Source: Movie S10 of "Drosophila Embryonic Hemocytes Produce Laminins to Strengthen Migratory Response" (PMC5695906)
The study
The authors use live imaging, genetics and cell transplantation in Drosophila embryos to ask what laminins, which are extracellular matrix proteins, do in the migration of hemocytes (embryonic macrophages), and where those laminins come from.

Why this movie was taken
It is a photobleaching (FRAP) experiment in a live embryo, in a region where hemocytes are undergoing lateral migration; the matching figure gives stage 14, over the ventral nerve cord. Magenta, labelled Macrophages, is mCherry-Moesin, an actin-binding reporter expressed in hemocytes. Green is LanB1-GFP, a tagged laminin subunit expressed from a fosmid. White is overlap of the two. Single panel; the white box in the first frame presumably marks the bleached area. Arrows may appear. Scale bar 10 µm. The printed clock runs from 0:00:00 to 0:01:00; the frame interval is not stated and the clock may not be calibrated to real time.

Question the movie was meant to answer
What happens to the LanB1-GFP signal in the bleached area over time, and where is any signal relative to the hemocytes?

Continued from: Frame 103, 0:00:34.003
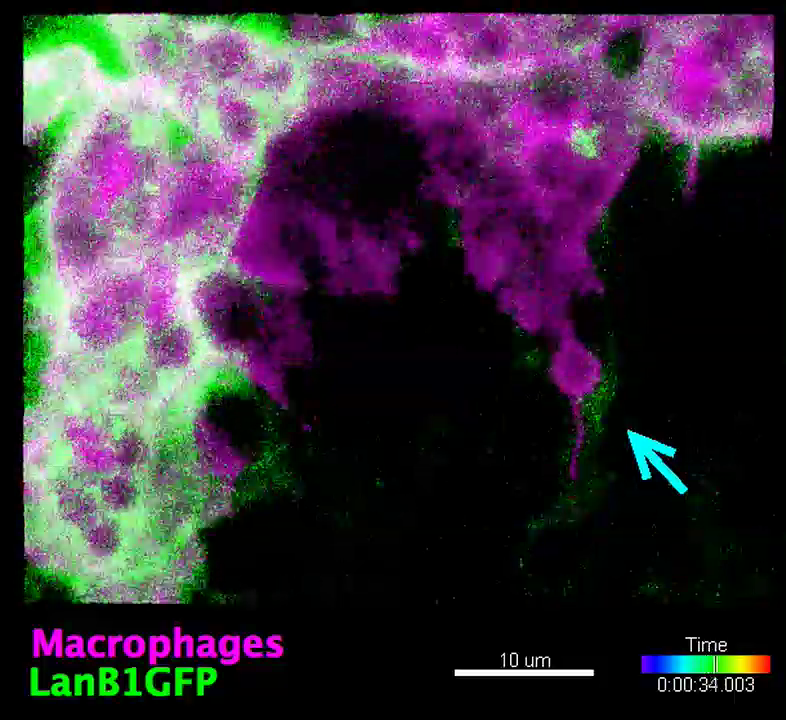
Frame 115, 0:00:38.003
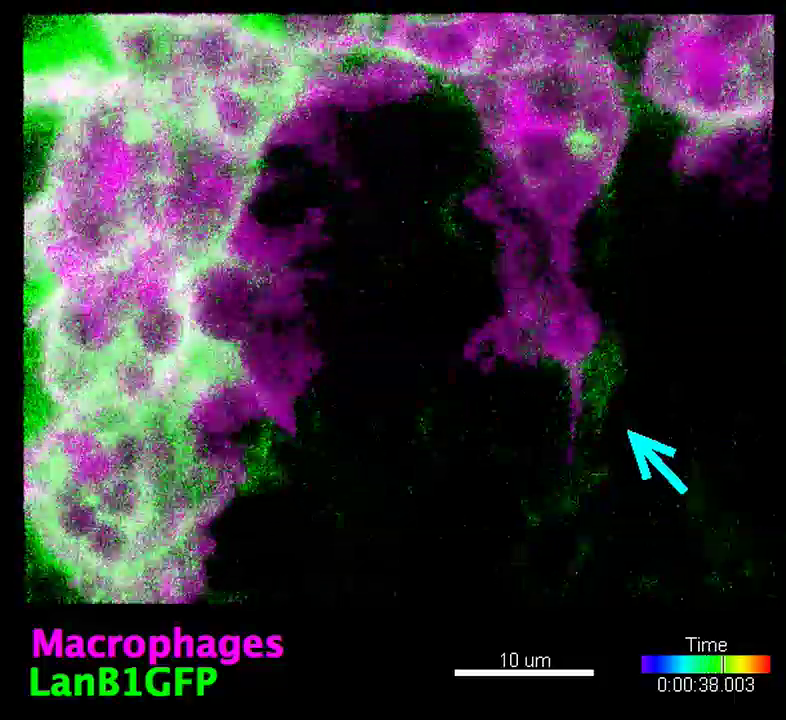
The tapering hemocyte peels its broad lamella off the bleached ground, and the laminin arc it had covered stands clear again in nearly the same place and at similar strength. The cell narrows to a thin neck and then thickens again, while the ragged lamella bridging to the neighbouring cluster shrinks to a strand and disappears.

Beyond the cyan arrow's tip, LanB1-GFP becomes brighter and broader beside the bulb. Here it nearly doubles on ground that labelled membrane was scarcely covering, so uncovering cannot explain the gain. Part of it arrives with the retreating bulb, whose laminin patch moves another 2 µm toward the cell body, but total signal along the process also rises by about a third. New laminin is therefore entering this space, by secretion from this hemocyte or by diffusion into the space around it; its source remains unproven.

The bulb itself draws back 2–3 µm and merges into a foot with a sideways spur of about 5 µm, so actin growth has probably redirected. The rounded hemocyte pushes out a new lamella in the last step, without obvious laminin.

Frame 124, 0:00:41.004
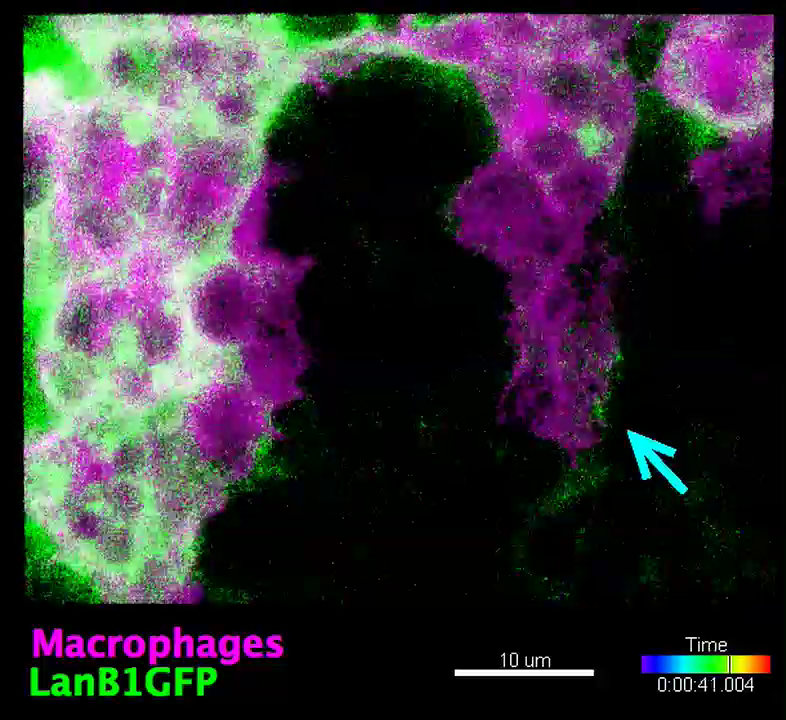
The tapering hemocyte reverses course and re-extends along the retraction fibre and laminin trace it had left. Membrane fills the gap between the sideways spur and the fibre, then the front advances about 6 µm, ending near the fibre's old tip. The fibre probably kept an adhesive foothold for renewed actin polymerisation, though guidance by the laminin is unproven. The LanB1-GFP patch beside the cell looks like a mere fringe because membrane now covers most of it; beneath the membrane it is still there, dimmer by roughly a quarter, while laminin nearer the advancing front strengthens. That is mostly masking, perhaps with some laminin spreading forward with the cell. Laminin beyond the tip remains visible as a curved trace.

On the opposite flank, a small lamella buds out and then broadens by 3–4 µm until it meets the fixed laminin arc, which survives as a thin rim. This second return to the arc fits reuse of the same ground.

The broad sheet near the box edge withdraws, mostly early, exposing a graded laminin border. That border could be existing or partly bleached matrix, or soluble laminin spreading inward from the edge; the bleached centre remains nearly dark.

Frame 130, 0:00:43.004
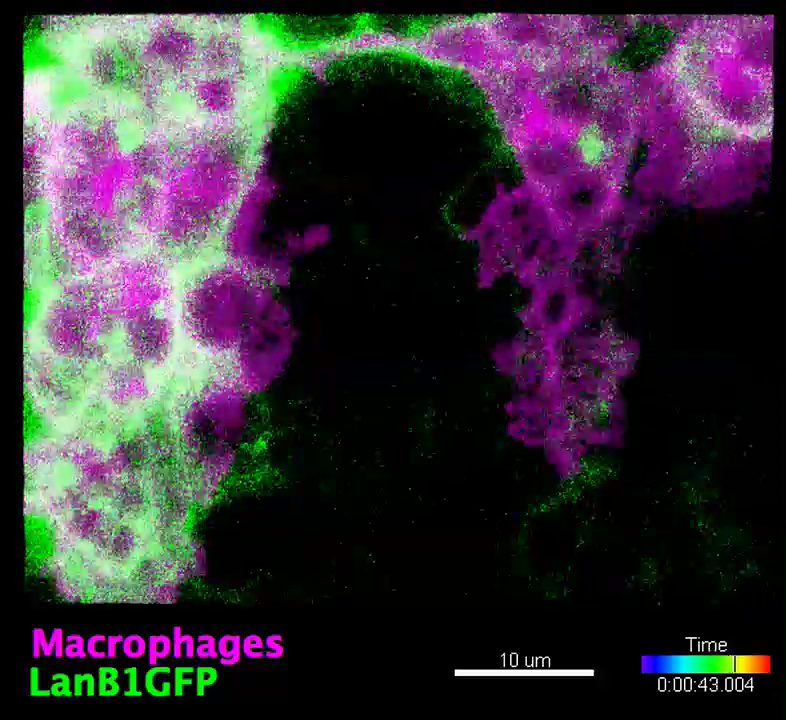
The tapering hemocyte spreads over the laminin-marked ground it re-entered, first blunting its front, then pushing its flank 1–2 µm past the former fringe. The LanB1-GFP patch that lay at the cell's edge stays in nearly the same place and now shows as specks within the Moesin-labelled outline. Membrane moving past a fixed patch suggests that this portion is matrix-bound, although some specks could be laminin inside the cell. The trace ahead also holds position as the tip advances about 1 µm alongside it, so neither clearly gains signal.

Behind this front the cell is contracting: in the last step its opposite lamella withdraws about 2 µm and leaves the curved laminin arc clear again. This is the arc already seen there, so it is a lasting feature of the ground rather than a new deposit at the cell's former margin.

In the same step, the rounded hemocyte spreads about 4 µm to meet the tapering cell, covering the laminin between them. That apparent loss is masking, since the GFP there barely changes. The wider bleached space stays nearly dark, apart from slowly strengthening patches far from the cell, which still argues against fast, even refilling.

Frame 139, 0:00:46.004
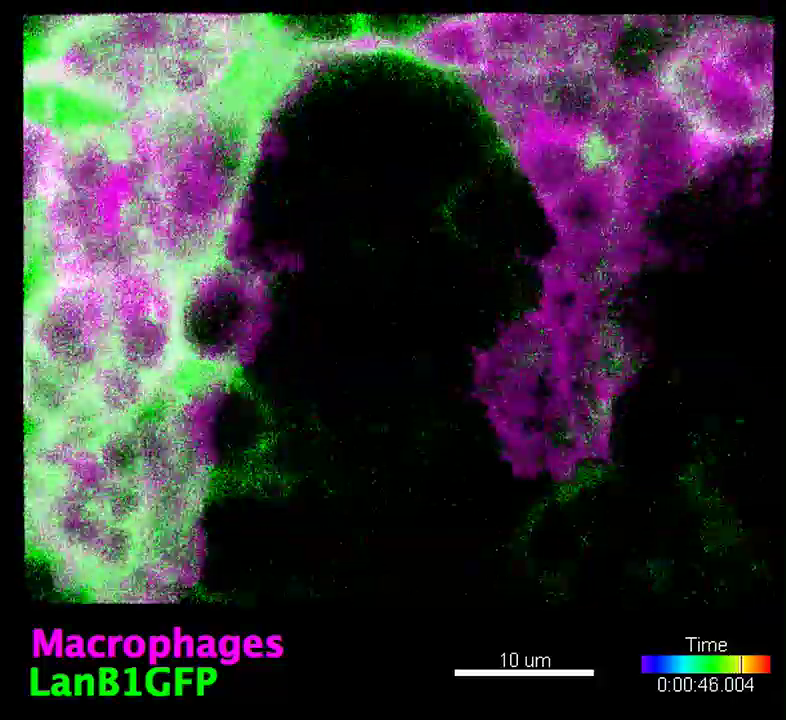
The tapering hemocyte is shifting its spread area toward its tip. It steadily strips its upper side lamella back by about 4–5 µm, leaving a short spike that then shrinks. Later, the front flank on the same side broadens by 2–3 µm, so actin assembly near the tip probably offsets contraction behind it. The curved LanB1-GFP line keeps its position as the membrane leaves, which supports matrix attachment, but it does not brighten. The newly vacated ground beside it stays nearly dark, so withdrawal does not always reveal or leave detectable laminin. Along the opposite flank, the specks formerly inside the outline now lie at its edge, and the trace beyond the tip persists.

The rounded hemocyte also reverses its recent spread, without a clear laminin deposit. In the neighbouring cluster, Moesin clears from two oval profiles, one now rimmed by laminin, probably around an unlabelled cell or space. Laminin's greater visibility there is mostly uncovering.

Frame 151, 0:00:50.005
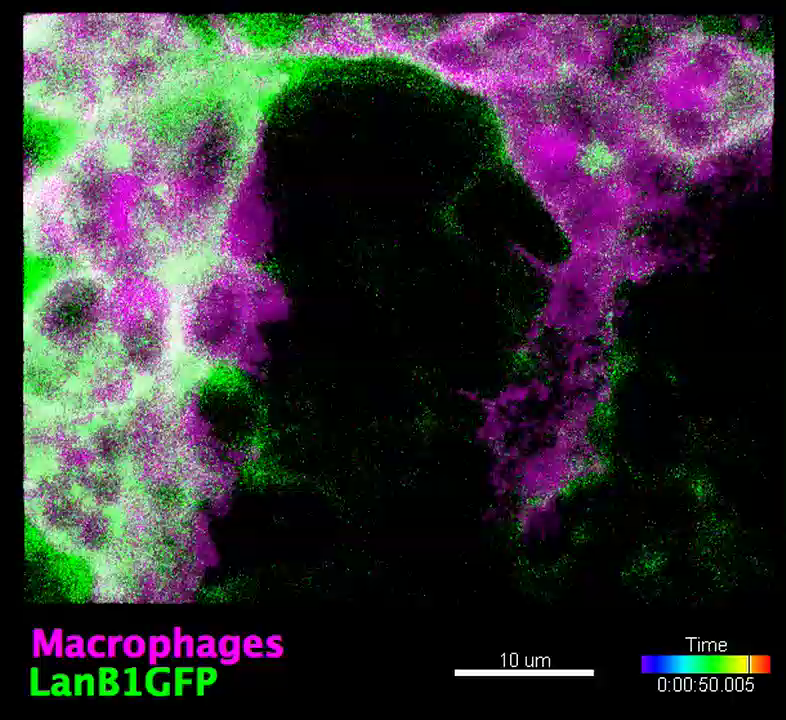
The tapering hemocyte now clears membrane from its flanks while advancing its tip along the laminin trace. Its broad sheet becomes perforated and narrow, leaving thin threads on one side that are probably retraction fibres. On the opposite flank, a line of LanB1-GFP emerges along the vacated edge and strengthens by roughly half. The gain reaches ground the cell still covers, so it is not only uncovering: laminin is accumulating along this flank, though whether this hemocyte secretes it is unproven. The front first sharpens to a point, then advances about 4 µm and crosses the curved trace, which stays put on either side.

Patches away from any labelled hemocyte also strengthen, by about a quarter, continuing a slow rise at places that held laminin before the bleach. Recovery is therefore not exclusive to hemocyte margins.

The rounded hemocyte sends a thin lamella into dark space. In the neighbouring cluster, Moesin fills the laminin-rimmed oval early, probably as a hemocyte moves across it, and two lobes then push out 2–3 µm without visible laminin. Contact alone still does not restore signal.

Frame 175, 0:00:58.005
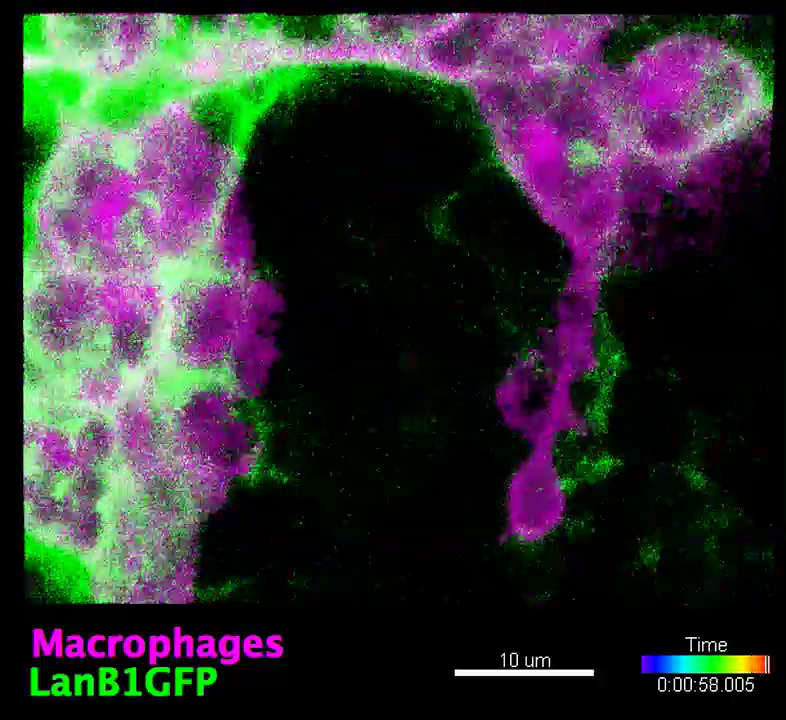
The tapering hemocyte retracts its perforated sheet into a stalk, leaving a clear laminin trace on the ground it vacates. The sheet first opens into strands, then collapses to a narrow shaft while its foot rounds into a smooth bulb. The tip first reaches nearly 2 µm farther and then barely moves until it starts to draw back, so it is probably adherent while contraction clears the flanks. In the last steps the shaft thickens and a looped lamella buds from one flank, suggesting renewed actin growth.

On the other flank, the LanB1-GFP trace stays put as the shaft pulls 1–2 µm away, leaving a dark gap between cell and laminin, so this trace is probably matrix-bound. It brightens early and then changes little overall. The remote patches hold their level too, so recovery beside the cell and far from it now look alike in time, and the trace alone does not favour local deposition over slow capture of diffusing laminin. Much of the bleached centre remains nearly dark.

In the neighbouring cluster, Moesin fills the laminin-edged oval beside the bleached space, mostly late, probably as a hemocyte moves in. Other hemocytes shift away, exposing bright existing laminin bands.

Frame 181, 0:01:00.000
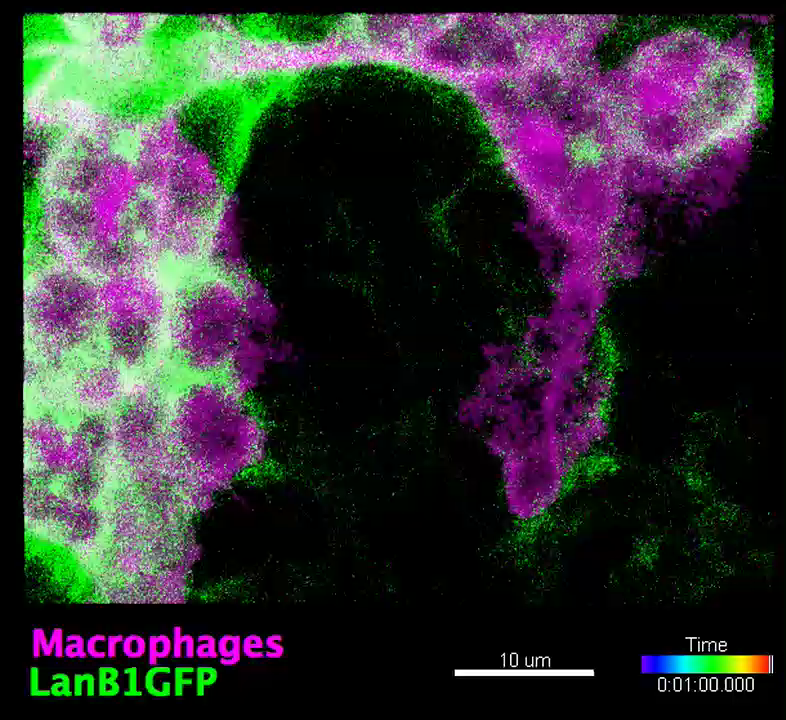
The tapering hemocyte spreads sideways again over ground it had just cleared, and one flank fills out to the laminin trace. On the opposite flank, its looped lamella first fills into a sheet, then fans out another 2–3 µm with a ragged edge, probably by actin polymerisation. Meanwhile the bulb draws back about 1.5–2 µm into the broadening foot, exposing weak LanB1-GFP just beyond the tip.

The laminin trace keeps its outer border as membrane moves in, narrowing to a fringe. This again indicates matrix-bound laminin partly masked by the hemocyte. The cell edge now coincides with that fringe, but whether laminin guides or limits it is a guess.

By the end, laminin beside this hemocyte has regained very roughly 40% of its displayed pre-bleach level, remote patches just under 20%, and much of the bleached centre little. Recovery is thus slow, patchy and stronger near the cell, as local supply would predict. But it also occurs far from labelled hemocytes and largely where laminin lay before, so diffusion into existing matrix fits part of it, and this movie alone does not prove that hemocytes are the source.

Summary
Hemocytes crawl over the ventral nerve cord with actin-driven lamellae, among laminin that, from other work, is secreted as trimers, partly fills the fluid space around the cells and is partly built into matrix (PMC5714436). Before the bleach (0–4 s on the clock, probably minutes), LanB1-GFP lay in bands beside hemocytes and in patches away from them. The bleach at 5 s erased it from the box. By 11 s Moesin had refilled one cell's slender process, but the laminin stayed dark, so it is not exchanging quickly. From about 15 s a weak haze appeared along one flank of the process, and at 18–19 s a faint arc appeared ahead of the cell's side lamella, before membrane reached it. The hemocyte drew in its bulb (19–38 s), re-extended (41–50 s), cleared its flanks (58 s) and spread again (60 s). The arc and the curved trace beyond the tip held position as membrane came and went, indicating matrix attachment, but the brightest patch travelled about 8 µm with the retreating bulb (28–38 s), so some laminin moves with the cell or with the space around it. By 60 s laminin edged this cell's flank and tip and formed fainter patches farther away, while much of the bleached centre stayed dark.

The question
LanB1-GFP returns slowly, weakly and in patches, with its clearest signal bordering a hemocyte. By 60 s the cell's flank has regained very roughly 40% of its displayed pre-bleach level, remote patches just under 20%, and much of the centre little. Gains beside the cell occur on exposed ground (34–38 s) and under membrane (46–50 s), so they are not only uncovering. Remote patches also rise steadily from about 20 s, level off after 50 s and rise slightly at the end, so recovery is not exclusive to hemocytes. The movie answers location fairly well and source only partly. Stronger recovery near the cell fits local secretion, but diffusion into space opened by the hemocyte, binding at old matrix sites and supply from other cells also fit.

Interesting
1. Returning laminin largely follows the pre-bleach pattern, and the arc returned near the old band before the lamella touched it. New laminin may be captured by existing matrix; incomplete bleaching is less likely, because these sites were dark first. Confidence is fairly high for the pattern and moderate for the cause. Test: mark the matrix with a second, unbleached label and register it before and after bleaching.

2. A laminin patch moves with the retreating bulb while the arc and distal trace stay. It may be a soluble halo in the space the hemocyte holds open, laminin on its surface, or matrix pulled by it. Confidence is high for the movement and low for the cause. Test: repeat with secreted GFP, which can fill the space but not bind matrix.

3. A compact LanB1-GFP spot stays with the tapering hemocyte's body, near the box edge, from the bleach to 60 s. It could be a secretory store, engulfed matrix or laminin on the surface. Confidence is moderate that it is the same spot and low on identity. Test: z-stacks with Golgi and phagosome markers, and hemocyte-specific LanB1 knockdown.

